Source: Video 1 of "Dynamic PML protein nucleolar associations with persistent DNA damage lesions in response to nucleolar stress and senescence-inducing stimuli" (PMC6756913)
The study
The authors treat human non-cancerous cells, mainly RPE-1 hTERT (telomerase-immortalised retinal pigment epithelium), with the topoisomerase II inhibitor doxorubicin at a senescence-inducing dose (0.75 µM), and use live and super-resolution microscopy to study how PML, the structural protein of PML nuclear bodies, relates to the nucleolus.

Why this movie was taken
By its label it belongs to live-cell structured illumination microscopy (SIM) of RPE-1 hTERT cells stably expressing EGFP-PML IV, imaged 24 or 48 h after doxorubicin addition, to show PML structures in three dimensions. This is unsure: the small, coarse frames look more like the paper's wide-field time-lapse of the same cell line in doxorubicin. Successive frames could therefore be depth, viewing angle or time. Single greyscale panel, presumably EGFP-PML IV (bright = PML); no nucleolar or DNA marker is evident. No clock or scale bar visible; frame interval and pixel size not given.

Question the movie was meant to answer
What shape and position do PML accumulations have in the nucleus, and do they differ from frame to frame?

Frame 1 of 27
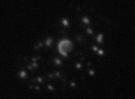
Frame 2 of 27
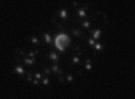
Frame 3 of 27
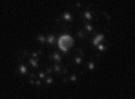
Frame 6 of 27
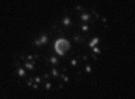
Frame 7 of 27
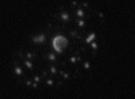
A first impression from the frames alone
One PML body appears to travel from the nuclear edge to a nearly stationary partner, dock, and end about half as far from the shell. Seen, by eye and with identity linked across frames: a lower-edge focus starts about two and a half shell diameters below the shell centre, moves inward most strongly at frames 8-13, and becomes the left partner of the pair below the shell. They join at frame 20, and the oval ends a little over one shell diameter away. The brighter partner keeps a roughly steady distance from the shell until docking. The notes record the pieces but not one continuous, one-sided path. Inference: the path exceeds confined jitter, so a chromatin channel, local chromatin flow or transport may guide it. The link at frames 8-10 is the weakest step.

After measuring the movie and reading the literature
A nuclear dot moves inward and docks
In one drug-treated nucleus, one PML dot moved inward relative to its nearby neighbours and ended beside another dot without visibly merging, but the path is not shown to be directed and its first part rests on one uncertain link.

What is missing comes first. There is no z stack, chromatin label or inhibitor, so the cause is untested, and the tests for direction came out against it: random step directions give as much net travel 10% of the time for the whole path and 13% for the securely linked part. The finding is one event in one nucleus; 0 of 5 other opened movies show it, three of them cropped too tightly to test.

The movie shows a doxorubicin-treated nucleus with a PML shell and about twenty PML bodies. It behaves as time: bodies keep their identities while the cell drifts and the shell turns from crescent to ring, as in Figure 4C. A frame is therefore probably 5 minutes, which is inferred. Frames 16 and 17 are one image.

The first reader's body is real. It starts 38 px from the shell centre and is 23 px away by frame 19, while its partner holds at 21-24 px. After registration on neighbours it moves about 14.5 px; nearby bodies move 0.1-5.1. Whole-nucleus motion leaves 6.6 px unexplained over the full path, more than for any of 17 controls, but the later leg alone fits within the control range. Bodies on the opposite rim move as far.

The weak point is where the reader put it. A faint second focus lies just inside the edge body in frames 4-8. At frame 9 one spot remains, 0.8 px from where the faint one should be and 5.7 px from where the bright one should be; none of 297 other steps misses by that much. Exchange is possible. Brightness adds up (595 + 285 against 857), nothing bright is left behind, and faint spots rarely brighten three-fold (1 of 104), which favours coalescence. The 10-11 px after frame 9 do not depend on this link.

Close pairing is supported: separation drops from 8.6 to 3.6 px at frame 20 and stays at 3.0-3.8 px for eight frames while the axis turns. Against it, lobe brightness changes at contact and summed signal falls in the last three frames, so overlap in projection remains possible. Of 46 nearby pairs, 5 approach strongly; this one most.

The figures examined do not report it. Large-scale, ATP-dependent movement and fusion of PML bodies are already described, and a search for movement along nuclear actin failed. I read it as one further example of known PML body mobility.

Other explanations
1. Two foci exchanged at 8→9: the edge body leaves focus while the faint one brightens. About 30%. For: faint focus predicts the new position to 0.8 px; the jump exceeds all 297 other steps. Against: it needs a several-fold brightening plus a simultaneous disappearance. With links made by distance only, 1 of 104 faint-spot steps brightened three-fold or more, at 4.4-fold; that one may be this event itself (not checked). Even if true, about 10 px of travel after frame 9 remains.

2. Nuclear rolling or squeezing moves a body at another depth. About 15-20%. For: shell turns from crescent to ring, focus changes, rim bodies 3 and 4 shift as far; the post-9 leg alone fits the depth model within the range of controls. Against: the full path misfits by 6.65 px, and nearby bodies hold station. Depth is poorly determined without z data.

3. Docking is overlap in projection. About 15-20%. For: lobe ratio changes at docking and signal falls in frames 25-27. Against: separation stays 3.0-3.8 px for eight frames while the pair turns as a unit.

4. Guided or motor-driven transport. About 7%. Random step directions give as much net travel 10-13% of the time.

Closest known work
Nearest opened: PMC535927, 4-D tracking of nuclear particles. It reports confined, obstructed, normal and directed motion (exponent 1.1 or more called directed), tied to local chromatin reorganisation, and summarises Muratani 2002 (rapid large-scale PML body movement stopped by ATP depletion), Eskiw 2003 (fission under stress, fusion on recovery) and corral diffusion plus chromatin translocation of PML bodies. Those originals were not opened. Same: large-scale movement, directed-type exponents, fusion of PML bodies. What is left as new: one PML body in a doxorubicin-treated cell approaching another from the nuclear edge and pairing with it, apparently unfused, for eight frames.

PMC9755150 (opened passages): PML bodies lie on nuclear actin filaments, but time-lapse failed to show movement along them.
PMC2854101 and PMC5980967 (opened passages): mainly protein exchange in PML bodies.
PMC2824845 (abstract only): CBP-containing bodies, some mobile and migrating toward the envelope, the opposite direction.
PMC11466457 (abstract only): later study of PML nucleolar associations and damaged rDNA.

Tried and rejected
- Blind frame-to-frame linking: broke at 8→9, exposing the second focus.
- Whole-nucleus motion as sole cause of the full path: disfavoured by affine and depth-allowing fits; not excluded for the post-9 leg.
- Directional persistence against randomised step directions: not significant for frames 1-19 (p = 0.10) or 9-19 (p = 0.13). Body 3 gave p = 0.016 over frames 1-19, but its track includes a merging elongated pair and it gave p = 0.48 over 9-19.
- Distance-only brightness test, free of the linker's brightness penalty: three-fold brightening is rare (1 of 104) but the test cannot exclude an exchange.
- Full fusion: not seen, separation stays 3.0-3.8 px.
- Two-Gaussian BIC as proof of two bodies: rejected, single bodies reach about 100.
- s004 pair as a second docking: rejected, already close in frame 1.
- Not possible with these data: z tracking, chromatin label, inhibitor tests.

